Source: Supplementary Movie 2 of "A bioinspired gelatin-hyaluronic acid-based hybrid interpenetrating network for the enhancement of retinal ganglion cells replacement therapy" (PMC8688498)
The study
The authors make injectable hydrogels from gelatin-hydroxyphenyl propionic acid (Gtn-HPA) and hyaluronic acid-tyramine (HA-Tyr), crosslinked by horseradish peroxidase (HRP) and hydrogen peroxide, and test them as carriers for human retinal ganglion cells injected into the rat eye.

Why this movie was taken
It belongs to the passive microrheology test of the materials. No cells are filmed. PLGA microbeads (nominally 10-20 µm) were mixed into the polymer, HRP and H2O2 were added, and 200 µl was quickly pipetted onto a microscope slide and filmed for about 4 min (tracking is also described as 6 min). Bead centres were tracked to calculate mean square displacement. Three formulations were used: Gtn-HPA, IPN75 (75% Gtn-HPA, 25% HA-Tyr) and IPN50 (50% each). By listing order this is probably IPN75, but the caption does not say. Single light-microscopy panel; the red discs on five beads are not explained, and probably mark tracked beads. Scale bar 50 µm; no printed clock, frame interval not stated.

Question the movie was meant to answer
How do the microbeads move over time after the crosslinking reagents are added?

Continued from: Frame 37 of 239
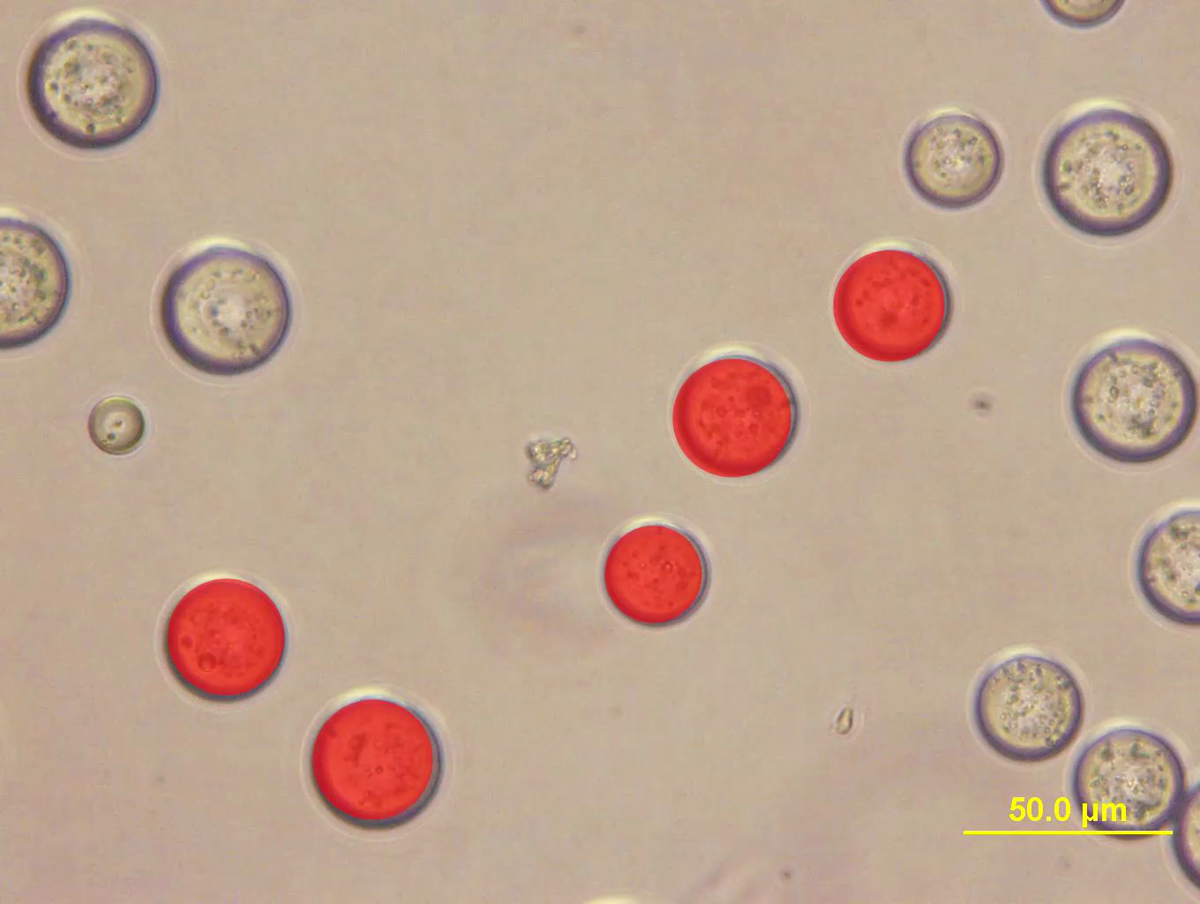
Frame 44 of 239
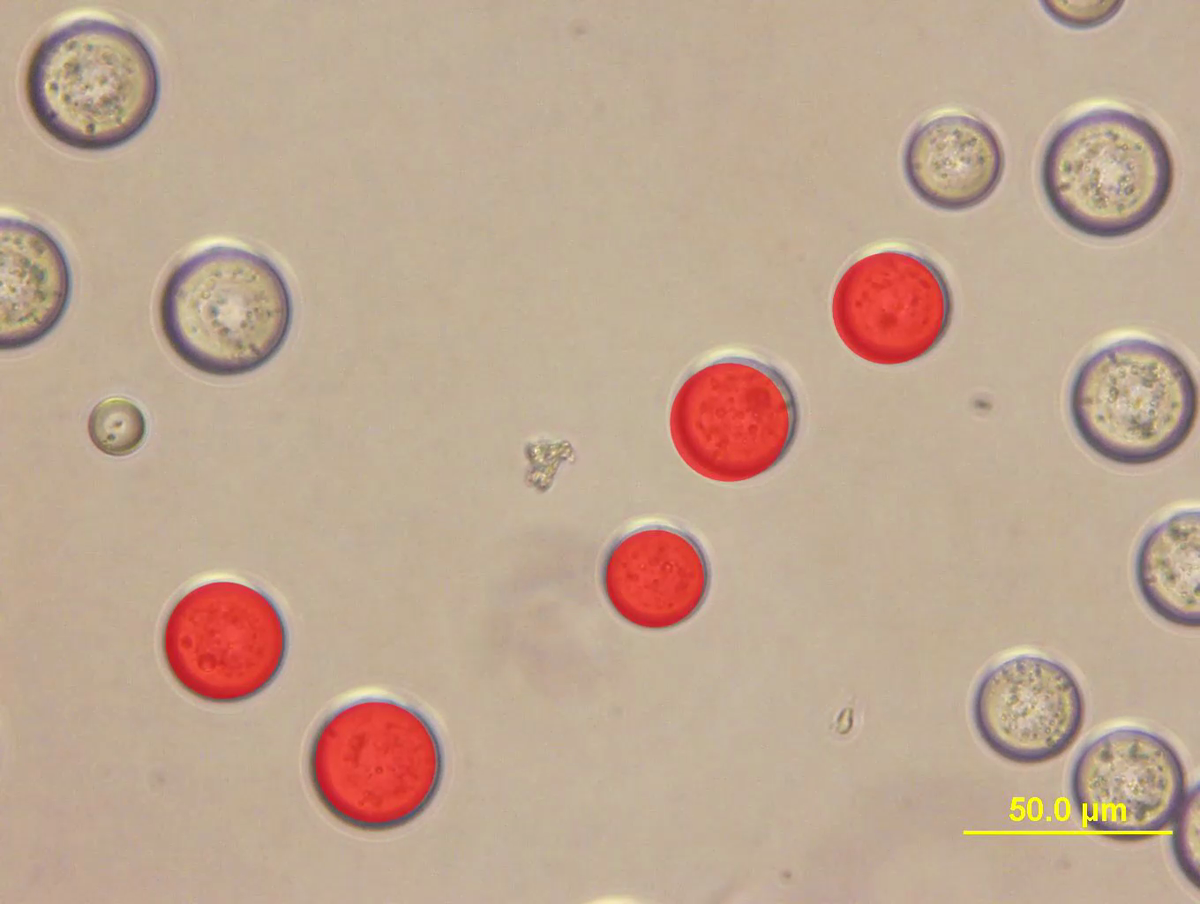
The drop still flows above the beads, and some of the beads still creep with it. The out-of-focus shadow travels about 10 µm further past the smaller central marked bead and turns fainter and patchier; faint streaks at the lower edge, which have been sliding the same way, leave the field. At about 1.4 µm per second, if one frame is about 1 s, the flow is hardly slower than before.

In focus, the central upper marked bead shifts by about 0.6 µm, its outer marked neighbour and the clump by about half a micrometre, all in the direction of the creep, while most unmarked beads hold within about 0.2 µm. The elongated particle does not move, although water would let it wander roughly 1 µm along each axis in 7 s, which fits attachment to the slide. Uneven creep over a fixed surface suggests a liquid or very soft material being sheared, with some beads better anchored than others. HRP is probably still bridging phenols, with no visible setting point. The marked discs slip by up to about 1 µm over their rims, which is not bead motion.

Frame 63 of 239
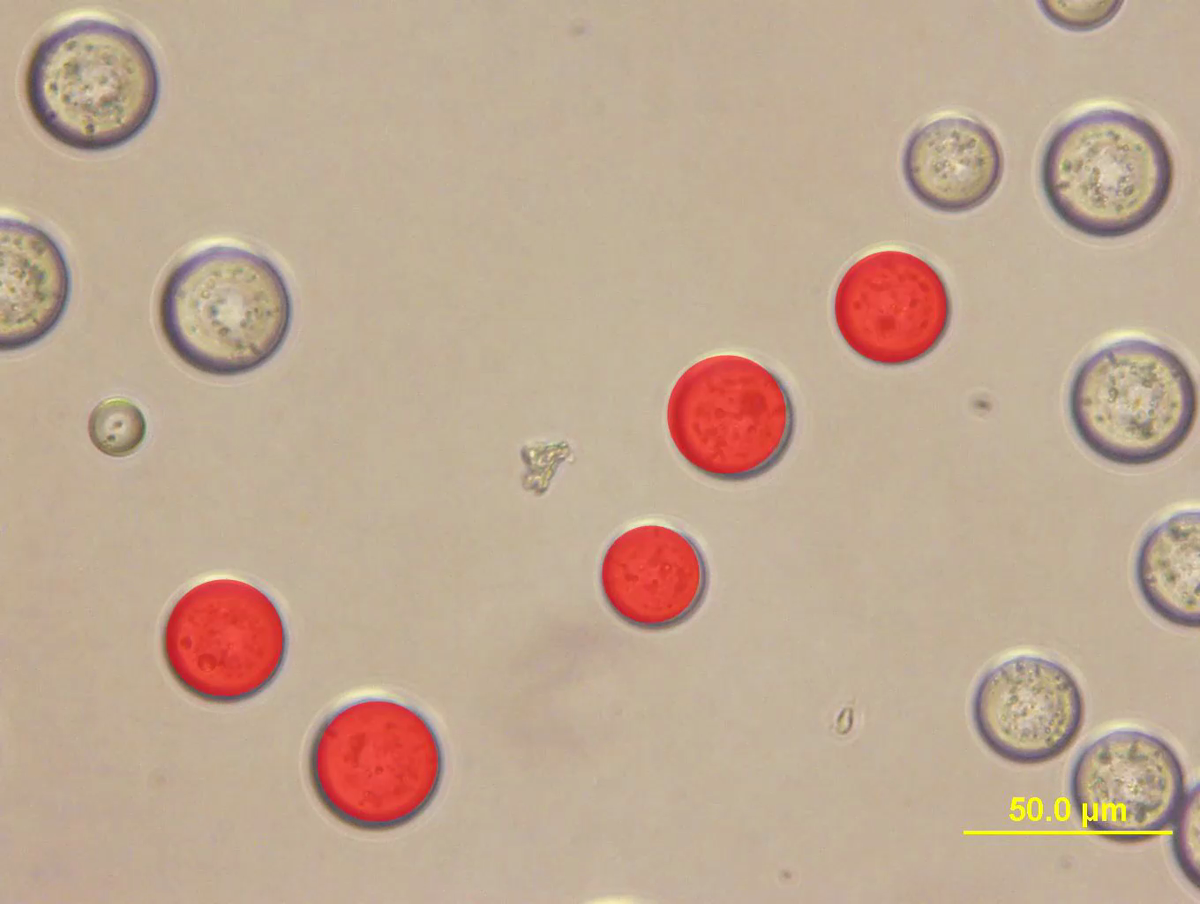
The beads near the clump are still being carried slowly, so the material around them has not fully set. The central upper marked bead moves about 1 µm and its outer marked neighbour about 0.6 µm, in the same direction as the earlier creep; the clump shifts by nearly 1 µm and turns slightly. The pores inside the central bead move less than its rim over the movie so far, as if it were rolling on the glass.

Most other beads, including the 14 µm one, hold within about 0.2-0.3 µm, so creep is now confined to a few objects. Uneven crosslinking by HRP could explain that, but so could uneven sticking to the glass. At another depth the shadow travels on by about 18 µm, roughly 0.9-1 µm per second if the interval lasts 19 s, against about 1.4 just before. The flow is therefore slowing, as it would in a thickening polymer or in a drop that is finishing its spread, and the two cannot be told apart here.

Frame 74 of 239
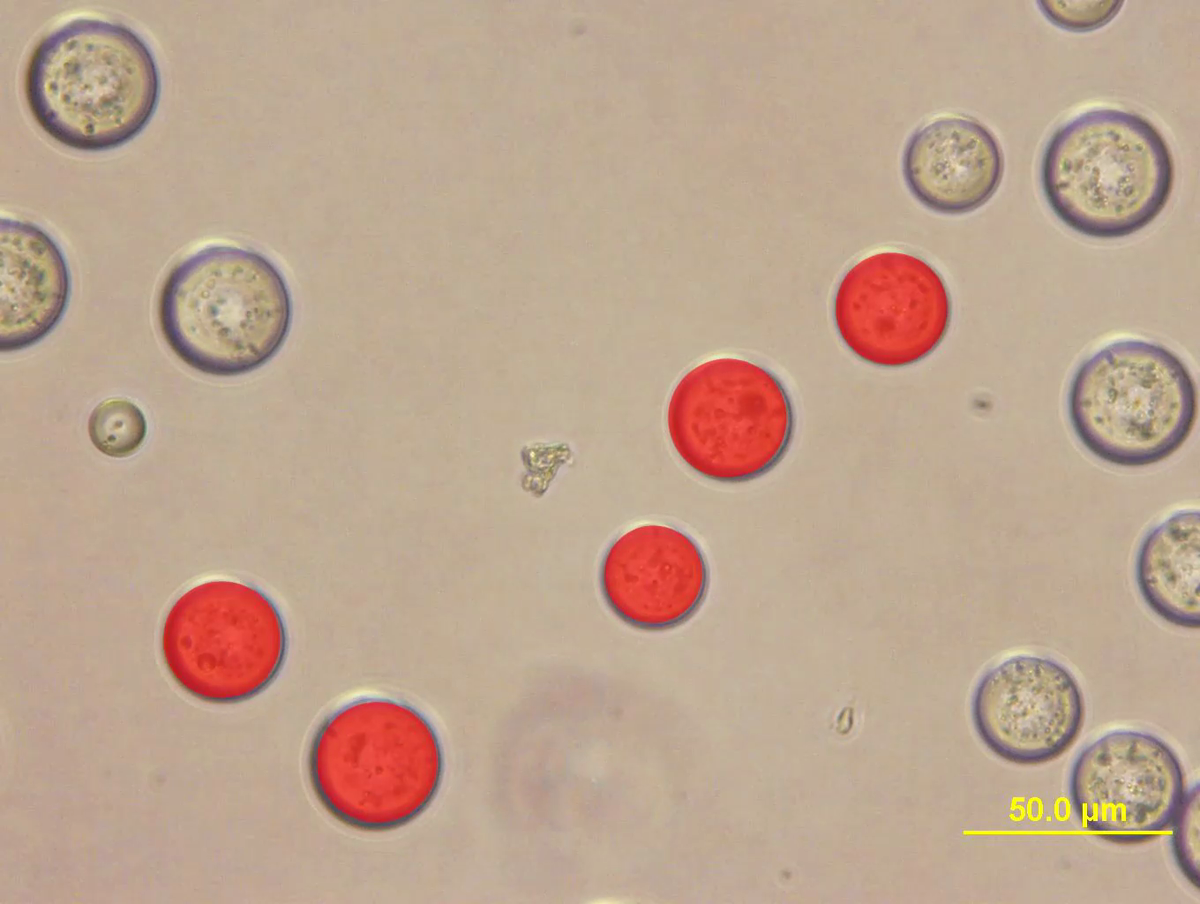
Material at another depth is still fluid, while the layer in focus is coming close to rest. The shadow below the marked pair changes from a smudge into a nearly complete ring with a pale centre, about 40 µm across, as expected for a bead or bubble well out of focus. It moves on by roughly 10-15 µm away from the pair. If this interval lasts about 11 s, that is far beyond Brownian motion for a large object, so the drop is still flowing there, perhaps with some settling as well; a feature riding on the drop surface remains possible.

In focus, the central upper marked bead and its outer neighbour creep by only about 0.4 µm and the clump by up to half a micrometre; the other beads and the elongated particle hold within about 0.3 µm. That contrast favours contact with the slide as one cause of the stillness, although uneven HRP crosslinking could also produce it. The upper central disc slips by about 1 µm relative to its bead.

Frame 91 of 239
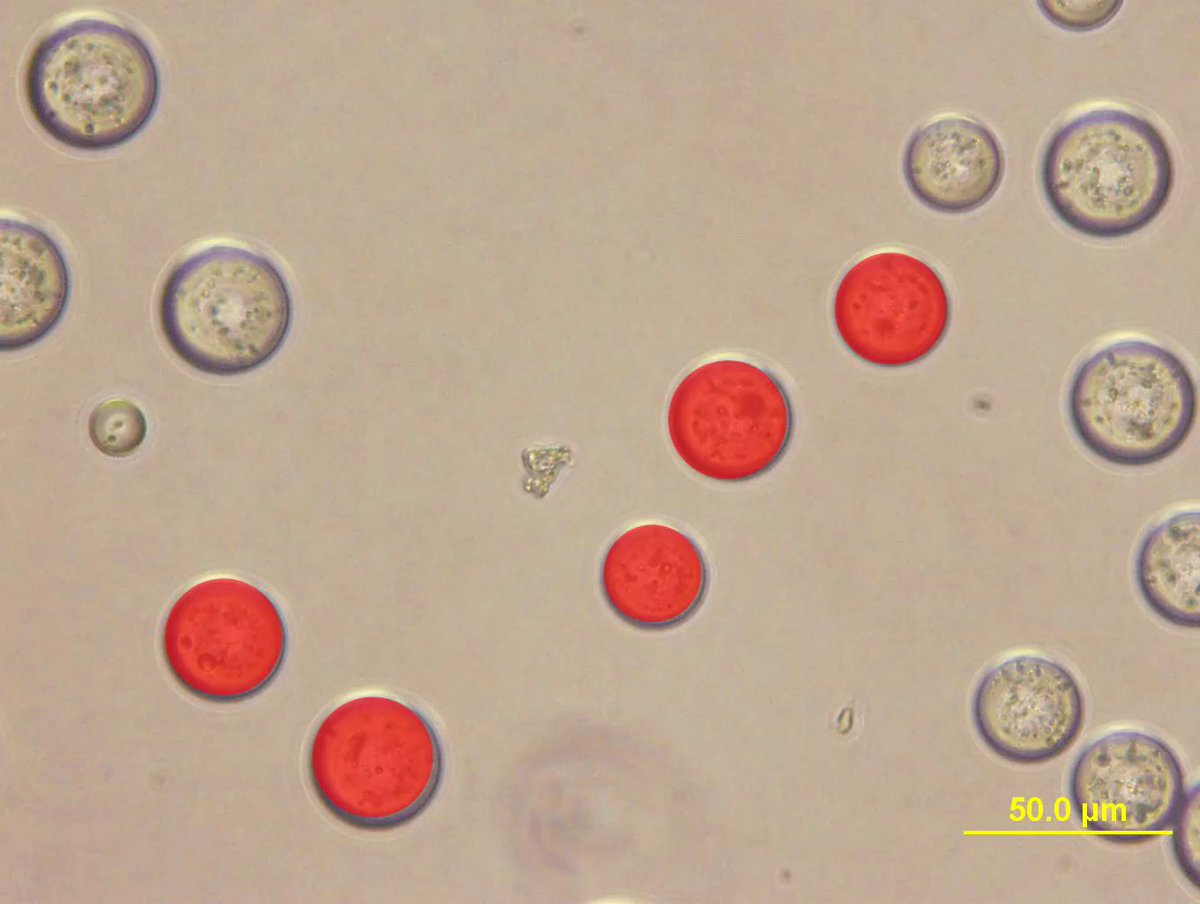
The liquid at another depth still flows while the particles in focus stay fixed, so the drop does not yet look like one continuous solid. The out-of-focus ring below the marked pair drifts on in the same direction, away from the pair, by roughly 10 µm. Its pace, about 0.6 µm per second if the interval lasts 17 s, is clearly lower than the 0.9-1.4 of the preceding minute. Because it travels sideways without much change in size, slow flow explains it better than settling; a feature carried on the drop surface also remains possible.

The in-focus beads, the clump and the elongated particle hold within about 0.3-0.5 µm. Fluid slows toward zero speed at glass, so particles near or on the slide could be still even before gelation. HRP may already have linked chains there, and thickening polymer would slow the flow above, but a load-bearing network across the whole drop should stop such shear. The lowest marked disc slips by over 1 µm while its bead stays put.

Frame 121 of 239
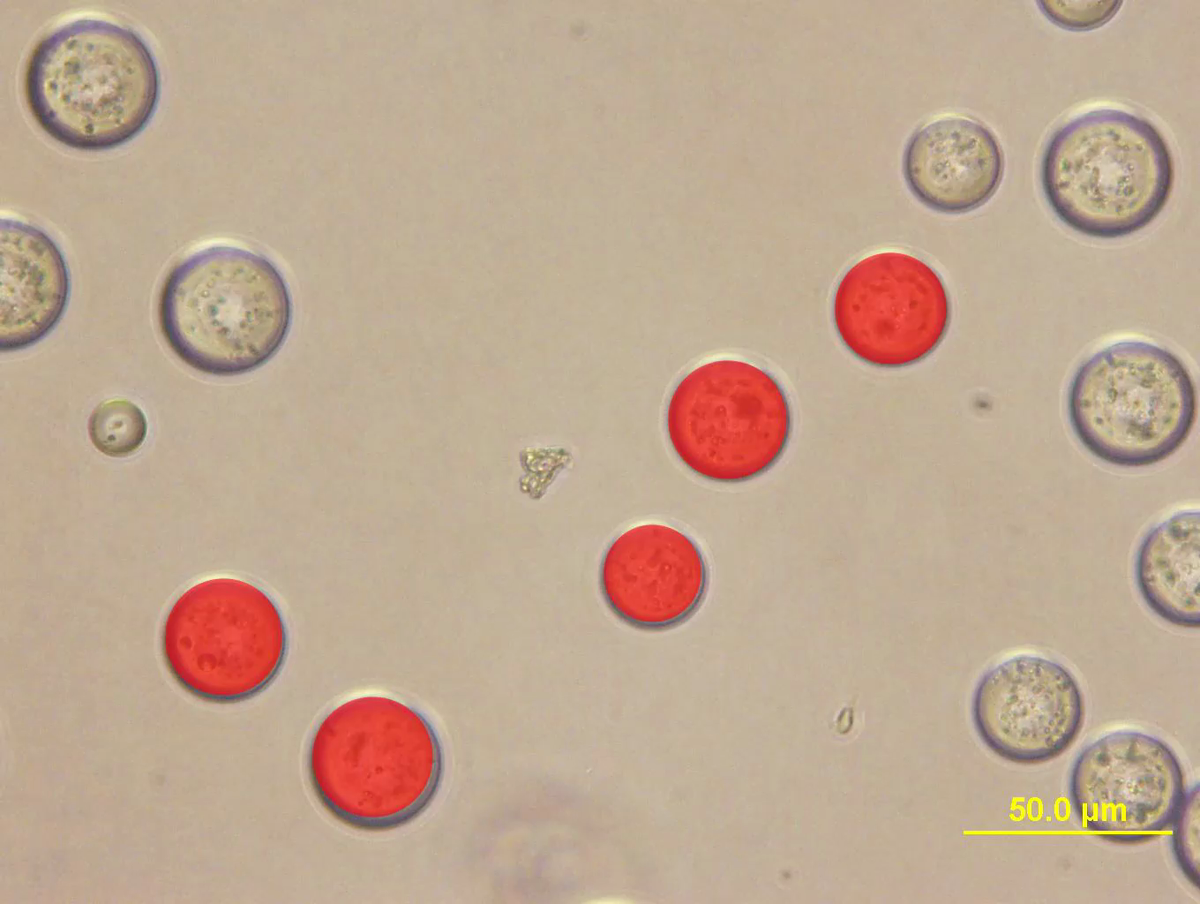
The drop still contains material that flows past the fixed particles, so about halfway through the movie there is no sign that one load-bearing network spans it. The out-of-focus ring keeps moving away from the marked pair, by another 13-17 µm in the same direction. At roughly 0.4-0.6 µm per second, if the interval lasts 30 s, it has about a third of its early speed of 1.7-1.8. HRP coupling should thicken the polymer and slow the flow like this, but a drop that is finishing its spread would slow too. A feature riding on the drop surface could also keep moving over a gel beneath it.

Most beads stay within about 0.3 µm; the central upper marked bead may creep by about half a micrometre at its rim. The elongated particle does not move, as expected if it is stuck to the glass. The clump shifts about half a micrometre and its upper arm draws in slightly. It may feel weak shear while its neighbours are better anchored, but it could simply be rocking on the slide.

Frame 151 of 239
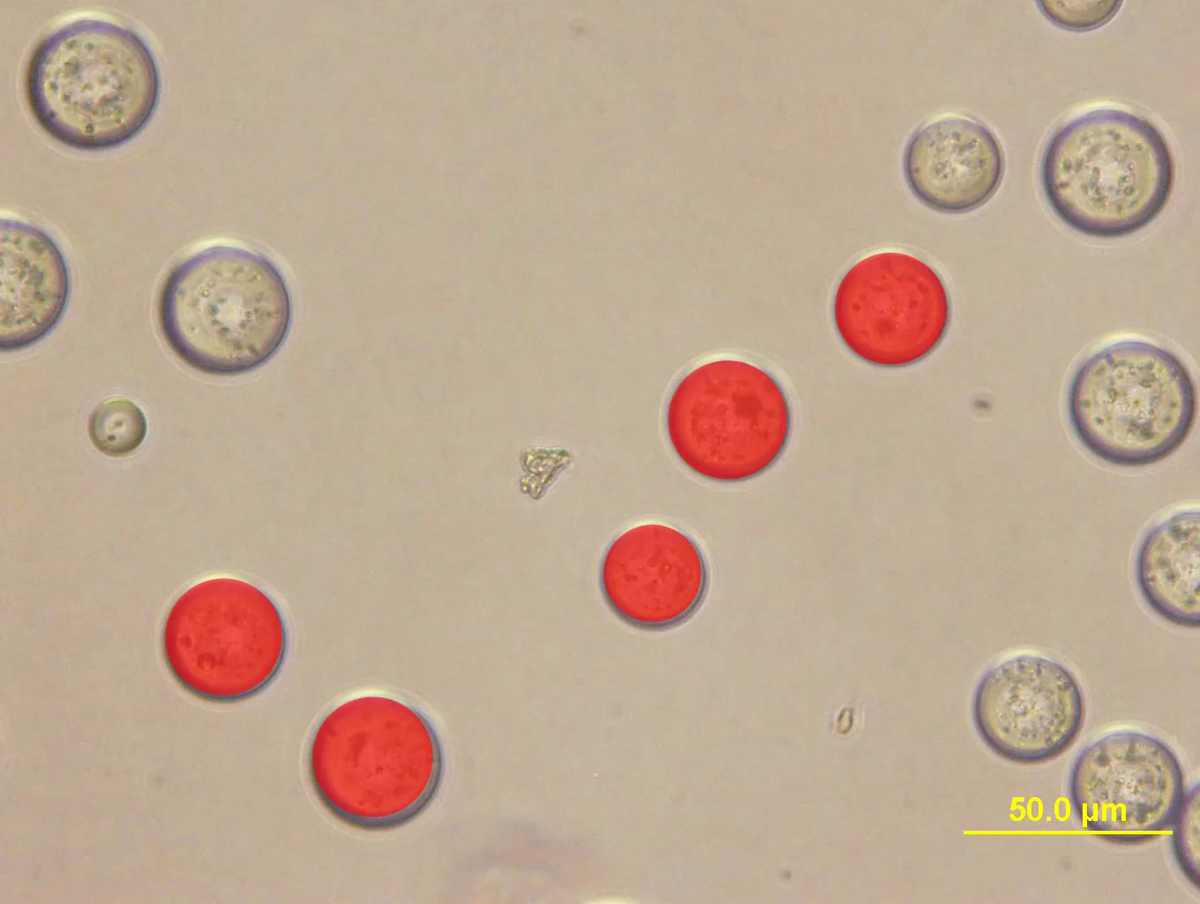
The in-focus layer is now almost immobile, while material at another depth still slides past it, perhaps more slowly. The out-of-focus ring shifts its upper edge a further 12-14 µm away from the marked pair, compared with 13-17 µm over the previous 30 frames. HRP-driven thickening could slow flow in this way, but the ring's edge is too blurred to be sure. It is also leaving the field and no longer looks like a complete ring, so it is becoming a poor probe.

The clump now holds its position and posture to within about 0.3 µm, without the creep seen earlier. It may be gripped by a stiffening network, or it may simply have settled against the glass. The marked beads, which crept by 1-5 µm in the first minute, now stay within about 0.2 µm over about 30 s. That arrest is what gelation near the glass would produce, but it set in gradually, and beads sticking to the slide while the flow dies away would look much the same.

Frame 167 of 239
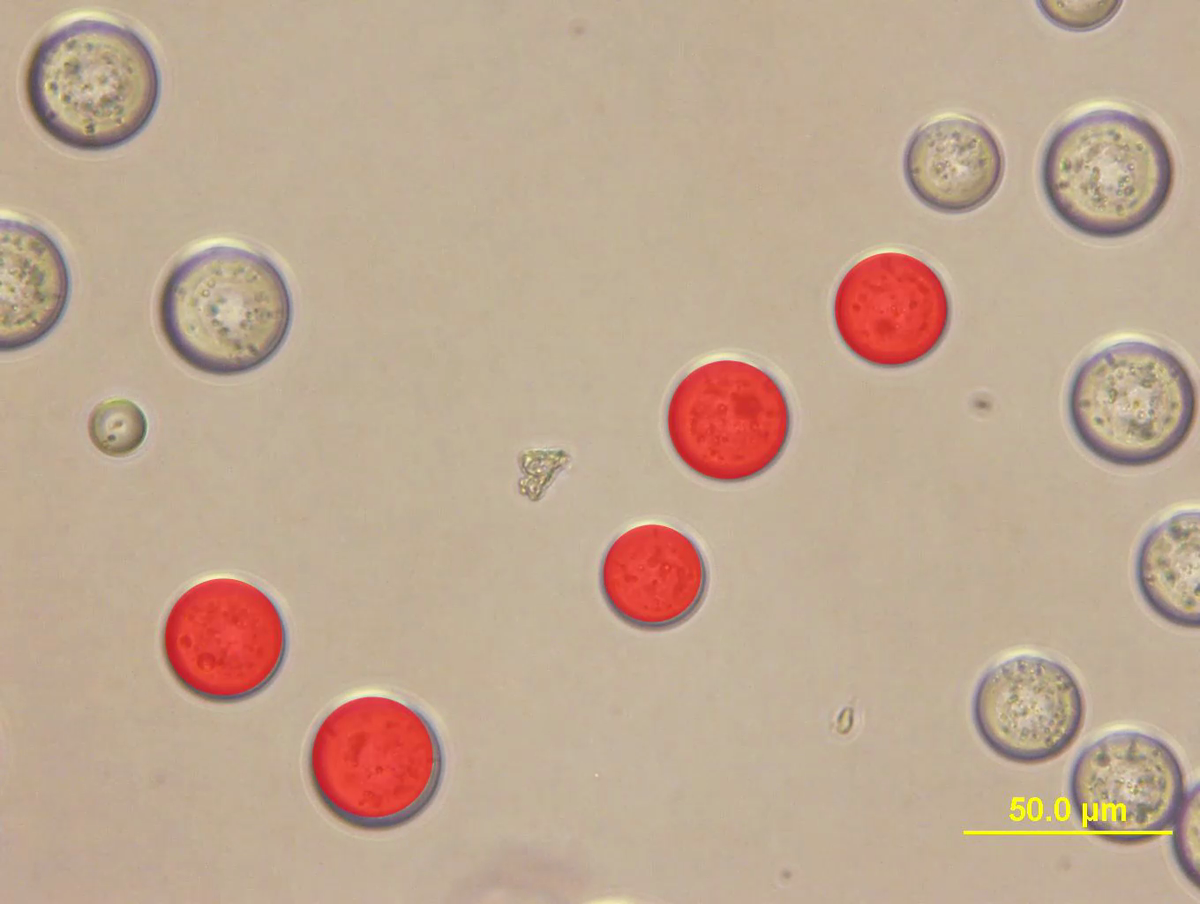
The in-focus layer stays locked, and the out-of-focus material sliding past it has slowed further. The edge of the ring nearest the marked pair retreats by only about 3 µm, in the same direction as before. If the 16 frames last about 16 s, that is roughly 0.2 µm per second, against 0.4-0.6 before frame 121 and about 0.4 in the following interval. This strengthens the case for slowing, as expected if HRP keeps adding phenol bridges and the polymer thickens, but flow in a drop that is coming to rest would look similar, and the edge is blurred and close to leaving the field.

Bead rims, the 14 µm bead and the elongated particle hold within about 0.3 µm. The clump shifts by at most about half a micrometre and its outline changes slightly, so its gripping or settling at frame 151 may not be complete, though an optical change could contribute. Continued sliding means no drop-wide solid is demonstrated yet, unless the ring rides on the surface.

